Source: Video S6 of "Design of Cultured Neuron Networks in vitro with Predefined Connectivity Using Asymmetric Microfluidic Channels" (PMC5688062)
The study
The authors plate dissociated primary hippocampal neurons from embryonic (E18) mice in two chambers of a PDMS chip, called Source and Target, joined by microchannels made of repeated asymmetric segments. Several segment shapes and sizes, designed to bias growth from Source towards Target, are compared by time-lapse imaging.

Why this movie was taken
It is an example of neurite growth in one microchannel with triangular segments joined by narrow bottlenecks (about 5 µm), used to illustrate how growth from each chamber was measured. Phase contrast, ×20 objective, no fluorescent marker and no drug treatment. Going by the paper's other figures and the triangle tips, Source should be at the left and Target at the right. Images were acquired every 20 min; the paper's matching stills are from days 6 to 9 in vitro, but no clock is visible in the frames supplied and the exact start is not stated. Channels are 600 µm long; segment length is not stated for this movie (probably 100 µm).

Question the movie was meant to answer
How do neurites entering the channel from each chamber behave over time, and how far does each group extend?

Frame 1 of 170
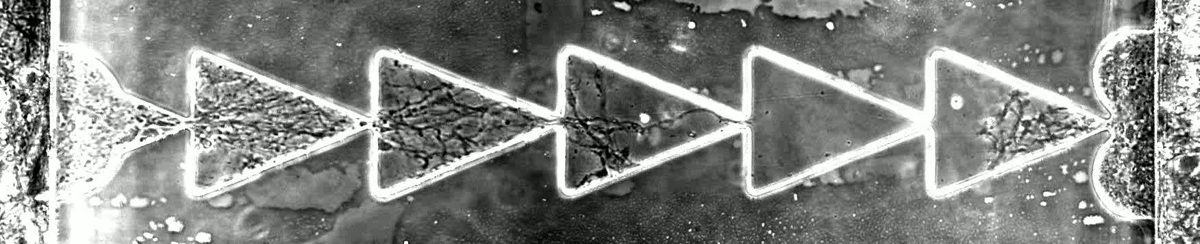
Mouse hippocampal neurons in two chambers are sending neurites into one shared channel, and each neurite is steered by the growth cone at its tip. From other work, actin-driven protrusion and adhesion to the coated floor pull the growth cone forward, microtubules fill in behind and stabilise the new shaft, and unsupported branches retract. Axons in other PDMS channels follow edges and avoid turning by more than 90 degrees (PMC11497309), so Source fibres should be funnelled along the converging sides into each bottleneck, while Target fibres entering at a triangle's tip should spread out and often meet the flat back wall or its corners. The movie tests whether this asymmetry favours one direction. Phase contrast cannot tell axons from dendrites, but processes this far from their cell bodies are probably mostly axons.

Growth is already unequal. Source neurites fill the entrance funnel and the first two triangles with a dense, branched mesh, and a sparser arbor occupies the back of the third. From it, a thin pioneer process runs to the next bottleneck, and its tip is just emerging into the fourth triangle, which is otherwise empty. Target neurites have passed one bottleneck and branched through about three quarters of the fifth triangle's length, leaving a clear strip before its back wall. The two populations have not visibly met.

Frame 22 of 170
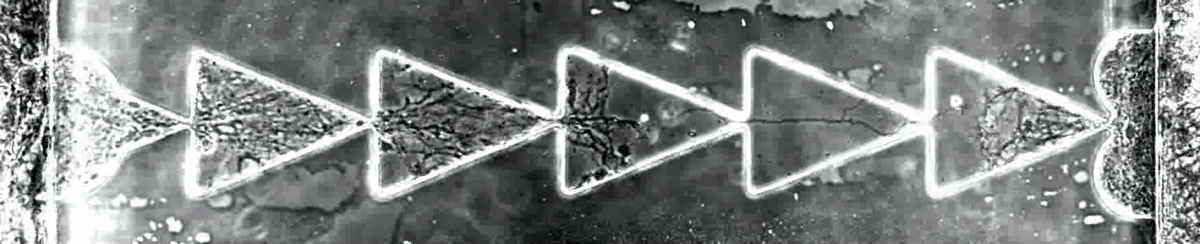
The Source pioneer crosses the whole fourth triangle and enters Target territory within about 7 h. Taking the channel as 600 µm long, its growth cone runs almost straight at about 20 µm/h for the first 3 h, probably because a stiff microtubule-filled shaft on a uniform floor keeps its heading. It then veers to one converging wall and slows to roughly 8 µm/h for under 2 h, probably while the cone probes the wall, before regaining nearly its first speed. A fine thread passes the bottleneck by about 6 h, and a broad growth cone then opens in the fifth triangle and closes much of the gap to the Target arbor. So the wall first delays the pioneer and then guides it through.

From about 5 h the shaft also sends out a thin side process, which reaches the opposite converging wall within about 40 min and stays. It is probably a collateral, since it starts on an established shaft well behind the tip.

The pioneer's stretch in the third triangle grows faint but the distal part keeps growing. The arbor behind it reshapes with no followers yet. Target neurites curl into a rounded front without net advance.

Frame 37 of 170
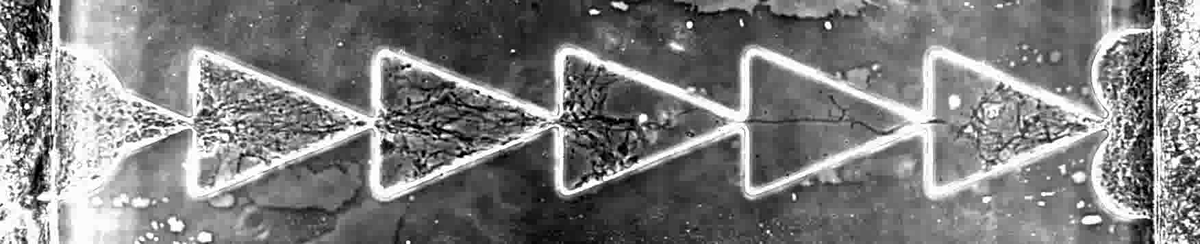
The Source pioneer meets the Target arbor almost at once. Already in the fifth triangle, it spans the remaining gap within about 20 min as a dark, straight process, so the two populations touch or nearly touch by about 7.3 h of the movie. The bridging stretch then thins and sags but keeps reappearing on much the same line, and the pioneer gains no further ground that can be followed. Its growth cone perhaps pauses among other neurites, but phase contrast cannot show whether they adhere, fasciculate or form a synapse. In the second half, Target branches push towards the back wall around this contact, so the Target front is also advancing.

In the fourth triangle, the thin side process to the wall persists for about 3 h, then a darker branch sprouts from the same place and the older strand fades. The shaft becomes sharply kinked beside it, as if pulled sideways. Each collateral would need local actin protrusion and then microtubule entry to last, and neither has clearly been secured. The third-triangle arbor thickens, and a thin process again spans toward its bottleneck; this could be a follower or the pioneer's previously hidden stretch.

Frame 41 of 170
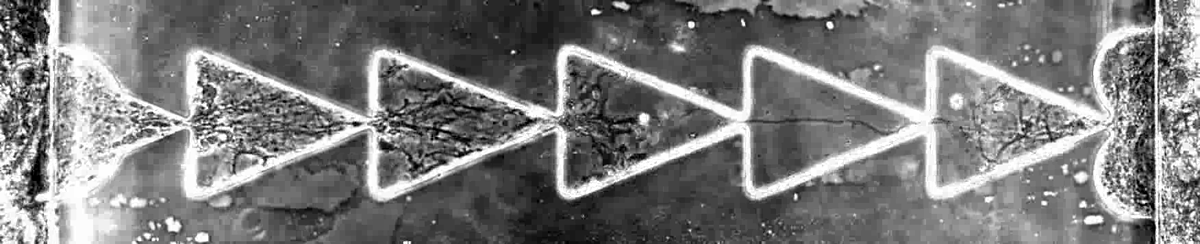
The Source pioneer loses its side process and straightens. For the first hour or so the side process and the sharp kink beside it both persist in the fourth triangle. Within the last 20 min the side process vanishes and the shaft runs in a smoother line to the bottleneck. If this was a collateral branch, it was not stabilised; its actin-rich tip probably lost adhesion and its microtubules withdrew or depolymerised. Axons elsewhere are known to hold actomyosin tension, so releasing a side anchor would let the shaft pull taut. A focus change in the last frame could hide a thin branch, but not easily explain the shaft's new course.

The pioneer's tip bridges the gap to the Target arbor partway through, then becomes too faint to place, with no clear net advance. A taut shaft suggests it is still held distally, perhaps by the floor, the bottleneck or Target fibres. Neither population's main front moves measurably.

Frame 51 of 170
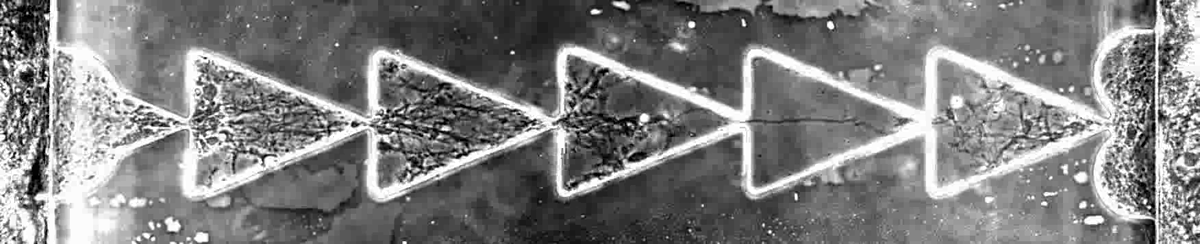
A second neurite appears in the far tip of the fourth triangle, so the pioneer no longer has it to itself. About 40 min into this interval a short dark process emerges from the bottleneck on the side away from the pioneer, roughly 10 µm long, and it persists. Over the same period strands gather at the bottleneck's mouth in the fifth triangle. The simplest reading is that a Target neurite has found the opening and grown back through it; a pioneer branch that turned round is also possible, because the bottleneck's bright walls hide the origin.

The Source arbor in the third triangle is catching up. Over about 3 h its branches thicken and push forward, most clearly along one converging wall, where new dark processes appear and persist. This fits growth cones using the wall as a guide, though most of the arbor still stops short of the bottleneck.

The pioneer keeps its course across the fourth triangle. Its side process has not regrown, which supports a real retraction. No follower has visibly used it as a track yet.

Target neurites spread further toward the back wall of the fifth triangle, and the pioneer's tip cannot be distinguished among them.

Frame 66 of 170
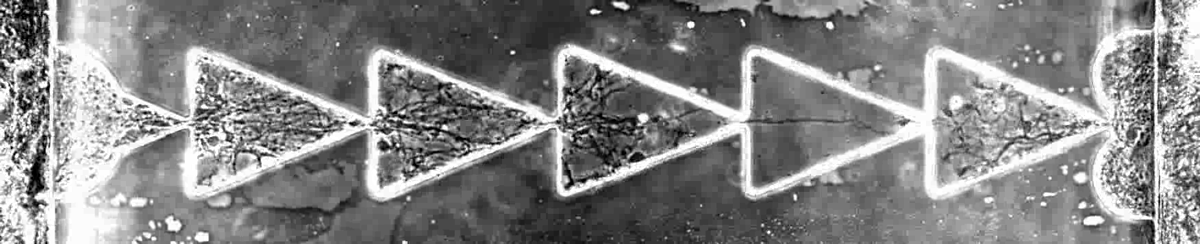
Both arbors gain a little ground over these 5 h, but most growth goes into remodelling. In the third triangle the Source front moves roughly 5 to 10 µm along the wall side, partly lost and regained, and branches darken toward the back corner, while the last stretch before the bottleneck stays almost clear. Growth cones there are probably extending and retracting in near balance, with surviving branches thickening as fibres bundle or add microtubules. Target neurites thin the clear strip before the back wall of the fifth triangle and send a branch along one converging wall towards its corner.

The pioneer still crosses the fourth triangle on the same course. Its distal part fades and returns, which looks more like focus than retraction, and such persistence fits a stabilised axon shaft. The short process at that triangle's tip also persists without lengthening, so whichever population it belongs to, it has gained a foothold but not yet a path. Late in the interval a small dark piece appears against the back wall, between its corner and the Source-side bottleneck. It is perhaps a neurite that entered from the bottleneck and turned along the wall, but its origin is hidden.

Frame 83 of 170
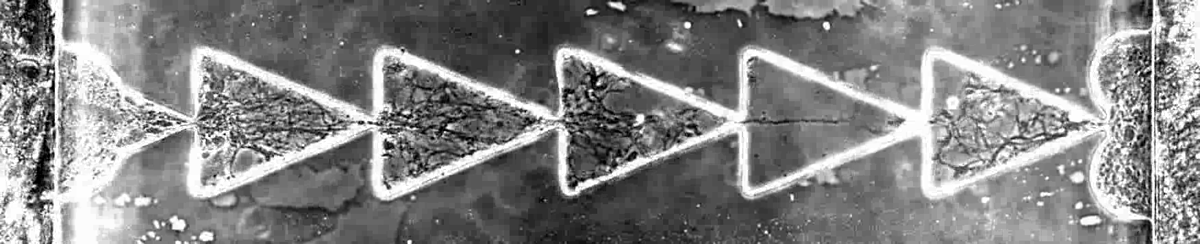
The Target arbor is consolidating. Over these 5 to 6 h its fine, patchy branches in the fifth triangle become a more continuous mesh of thicker, darker strands that loop and cross from the tip to the back wall. Sharper focus at the end exaggerates this, but the build-up starts earlier. Probably neighbouring neurites are zipping into bundles while new branches fill the gaps; in olfactory axons, such zippering reflects adhesion competing with tension (PMC5478281). Beside the triangle's tip a smooth-edged clear space opens next to one wall near the end, bordered by a dark strand, as if part of the mesh has pulled away from the wall.

The short process in the tip of the fourth triangle persists without clear extension, so the probable Target foothold there has not advanced. Growth goes into density more than reach, which fits the flat back wall hindering most Target neurites.

In the third triangle, the Source front advances a further 10 µm or so within the first 3 h, still with no clear follower through the bottleneck. The pioneer keeps its line across the fourth triangle; its distal part fades and returns, so I would not call this retraction.

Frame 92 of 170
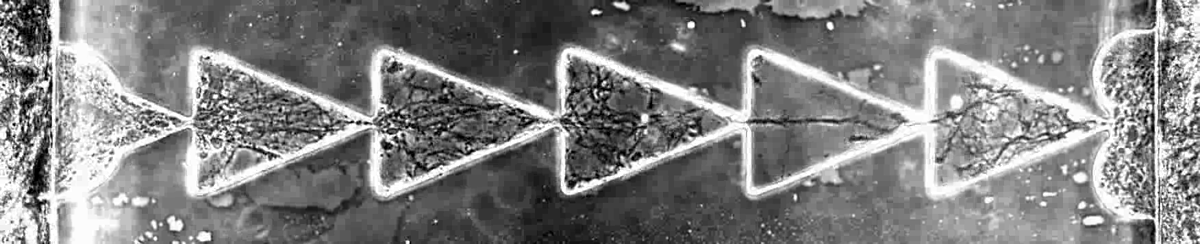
The fourth triangle is being colonised from both ends after a long quiet spell. Within the first 1 to 2 h the pioneer's shaft in its Source-side half roughly doubles in darkness and width, and it stays so. Focus changes at the start may add to this, but the persistence suggests that followers are growing along the shaft and bundling by adhesion; growth in calibre could look the same. Two thin side processes leave the shaft in the same hours. One, led by a small swelling, grows from the Source-side half to one converging wall within about 1.5 h; the other reaches the opposite wall near the pioneer's bend. Both are probably collaterals or followers leaving the shaft.

From the far bottleneck, the short process at the tip spreads along both walls, and one branch then grows along a wall towards the Source side, ending in a thick, dark tip. It gains at least 13 µm in the last 2 h. This direction makes a returning Target neurite the likeliest source, although a reversed pioneer branch cannot be excluded.

Target branches in the fifth triangle look patchier along part of the back wall, so their mesh is still being remodelled.

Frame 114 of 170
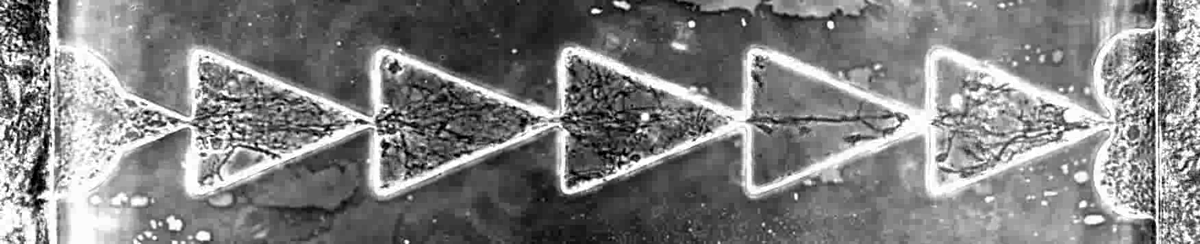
The Source side is turning the pioneer's route into a shared, branching path. By about 5 h into this interval the third-triangle arbor fills its last gaps and its strands converge almost to the bottleneck, so the slow front has caught up. Beyond it the shaft in the fourth triangle keeps thickening along its length. Within about 3 h, several short processes also sprout near the Source-side bottleneck: a thin curled one on one side does not last clearly, while two stubby ones on the other persist. They are probably follower growth cones or collaterals probing open floor, kept or withdrawn according to adhesion. The earlier thin branch to the wall fades and returns, so it has probably been kept.

Near the far bottleneck the pioneer's path splits into two strands, and the side process to one wall remains. The wall process that grew out of the bottleneck keeps its blunt tip facing the Source side but creeps forward only a few micrometres, so this probable Target neurite is stalled, not withdrawn.

In the fifth triangle, Target neurites gather into fewer, thicker strands with clearer floor between them, suggesting bundling and pruning, and the smooth clear space beside its tip enlarges.

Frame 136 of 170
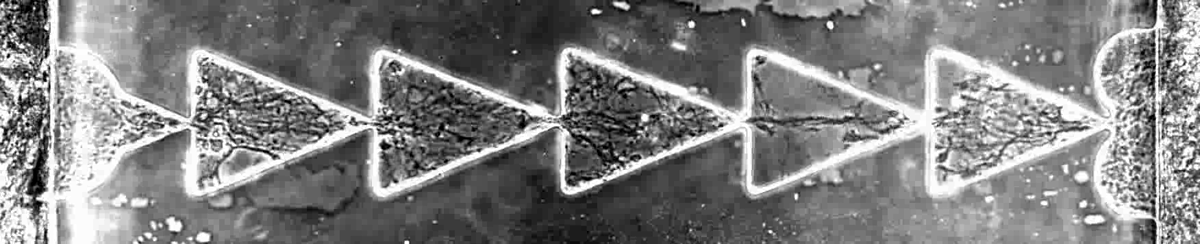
The Source route through the fourth triangle is consolidating. The bundle reaches its greatest thickness within the first 5 h and then thins slightly on its Source-side half, so fibres are probably joining and rearranging rather than simply accumulating; phase contrast cannot count them. The thin branch to one wall becomes clear again for several hours. The stubby processes near the Source-side bottleneck persist with little advance.

Dark material that already sat in the back corner now extends along the back wall until it nearly meets the bundle at the Source-side bottleneck, with a small loop at its end. It may be a neurite growing back from the corner or a Source collateral thickening along the wall; the order of appearance favours the first.

Near the far bottleneck, the wall process persists and its blunt end thickens and branches, almost without advancing. A probable Target growth cone can thus hold a position in Source territory for hours.

In the fifth triangle Target neurites fill the floor more evenly again, with finer strands fanning from the tip, so the pruning suggested earlier was temporary at most. The third-triangle arbor stays dense and mainly rearranges.

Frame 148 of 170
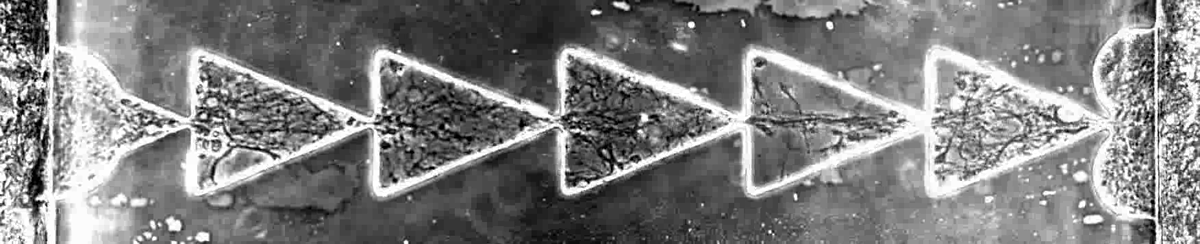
A growth cone now crosses the fourth triangle against the intended direction. The wall process held near the far bottleneck for some 15 h begins to extend about 2 h into this interval. It runs along the wall towards the Source side, turns off it, passes across the Source bundle, and re-emerges on the other side with a swollen tip. Its path lengthens by about 45 µm in 1 h, roughly twice the pioneer's open-floor speed, then slows to about 10 to 20 µm/h as it heads for the back corner. The order shows one neurite crossing the bundle, not branches leaving it. Because it comes from the far bottleneck it is most likely a Target neurite, though a turned-back Source branch cannot be excluded. It crosses the bundle instead of following it, so contact with other neurites does not capture it. It may have gathered microtubules during the long pause.

The Source bundle loosens into several parallel strands, supporting the idea that followers joined the pioneer.

In the third triangle, a strand near one wall opens into a forked loop, probably by unzipping and re-adhering under tension. Target neurites in the fifth triangle rearrange into looser, curved strands.

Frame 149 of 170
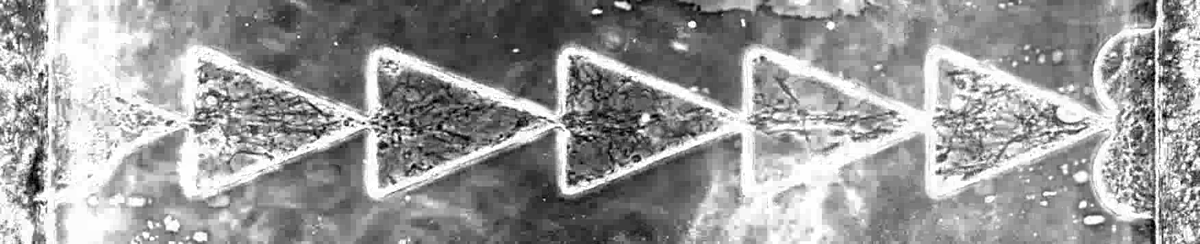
A sudden brightening, not a neuronal response, dominates this 20 min step. It washes out the Source entrance and one side of the fourth triangle and also covers the cell-free PDMS outside the channel, so it is optical; handling such as a medium change could cause it, but none is stated. The thin branch that had reached the wall on that side is lost in the glare, and its disappearance should not be read as collapse.

The neurite crossing the fourth triangle survives: it is still visible on both sides of the Source bundle, and its tip has moved about 4 µm further toward the back corner. The bundle appears as several separate strands, as it had begun to before the glare.

In the first triangle, the large clear space beside one wall, until now edged by thick dark strands, is abruptly smaller and its border on the corner side is thinner. Strands may have slackened or detached there, perhaps through a mechanical disturbance, but lost contrast exaggerates the change. The other Source arbors and the Target mesh keep their extents, as expected for adherent neurites.

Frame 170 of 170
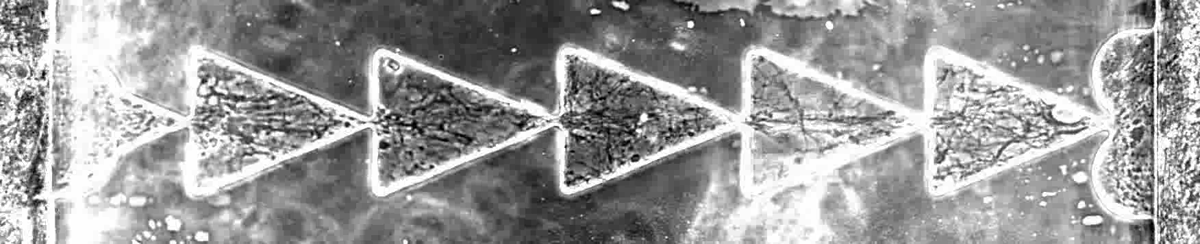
The neurite that crossed the Source bundle is consolidating and pushing on to the back corner of the fourth triangle. For the first 2 h its tip gains little, while the shaft beyond the bundle thickens and becomes continuous. The tip then spreads and forks, one branch reaching toward the back wall, and from about 4 h a dark process extends to the opposite converging wall and into the corner. Its course across the bundle stays fixed, so it has probably gained microtubules and firm adhesion where the earlier side process failed. Most likely of Target origin, it has met the flat back wall and its corner, where the design should trap such growth; whether it escapes cannot be seen. By the end a fine network fills that corner, and the shaft's other end forks near the wall it came from. Glare still hides the branches there.

Target neurites in the fifth triangle rearrange into thicker curved strands, probably by re-bundling.

Over about 56 h, Source neurites filled three triangles densely and a pioneer, probably followed by others, reached Target territory. Most Target growth stayed in the fifth, but one probable Target neurite crossed most of the fourth. The bias fits the design but is not absolute, and one channel cannot separate geometry from differences in neuron number or health.

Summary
Mouse hippocampal neurons extend neurites led by growth cones, which navigate by adhesion and wall contact; unstabilised branches retract. At the start, Source neurites fill the entrance and two triangles, with a sparser arbor in the third, while Target neurites occupy about three quarters of the fifth. One Source pioneer crosses the fourth triangle at about 20 µm/h, slows at a wall, enters the fifth by about 6.5 h and meets the Target arbor by about 7.3 h. A side process it sends out at about 5 h is replaced, then lost at about 13 h. At about 14 h a short process, probably a Target neurite, emerges from the far bottleneck into the fourth triangle and stays. The Source arbor slowly fills the third triangle, reaching its bottleneck by about 35 h. From about 28 h the pioneer's path thickens, probably as followers bundle onto it, and side branches form. Over the same hours the process from the far bottleneck grows along a wall towards the Source side and then stalls. At about 47 h it restarts, crosses the Source bundle within an hour and reaches the back corner of the fourth triangle by about 55 h. Target neurites otherwise fill, bundle and refill the fifth.

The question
Partly answered. Source growth has two fronts: a fast pioneer that crosses the fourth triangle and meets the Target arbor (frames 1 to 23), and a slow dense front that reaches the end of the third (by about frame 107), followed by thickening and branching in the fourth. Target growth fills most of the fifth triangle, about 100 µm from its first bottleneck. One neurite, most likely from Target, passes the next bottleneck and crosses most of the fourth (frames 43 to 170), which would roughly double the Target reach. This fits a strong but incomplete Source-to-Target bias. In another triangular channel of this study (Video S3), Target neurites fill the nearest triangle while Source processes cross several. However, the Source tip becomes unresolvable among Target fibres, the bottleneck hides the origin of the counter-growing neurite, and no straight control was examined.

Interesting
1. The pioneer crosses the fourth triangle largely alone for about 28 h; then its signal doubles within 1 to 2 h and stays high. It may become a scaffold for followers by adhesion. I am fairly sure of the thickening, less of the cause. Sparse fluorescent labelling would count fibres, and laser-cutting the pioneer would test whether followers need it.

2. The counter-growing neurite stalls beside a wall for some 15 h, then gains about 45 µm in 1 h, twice the pioneer's speed, and crosses the Source bundle without joining it. I am confident of the path, moderately sure it comes from Target. It may have lacked adhesion or microtubule supply, or waited for a cue from the bundle. Different labels in the two chambers, with microtubule and actin reporters, would settle its origin and the cause of the restart.

3. In the first triangle, a clear space with a smooth dark rim is visible beside one wall by frame 10, enlarges until frame 148, then shrinks abruptly at frame 149 with the optical change; a similar space opens near the Target entrance by frame 80. Bundles may span the wall under tension, since in olfactory axons zippering reflects adhesion against tension (PMC5478281), or the mesh may detach locally. I am sure of the openings, unsure of the cause. Cutting the rim strand, blocking adhesion molecules and a viability dye would help separate these.

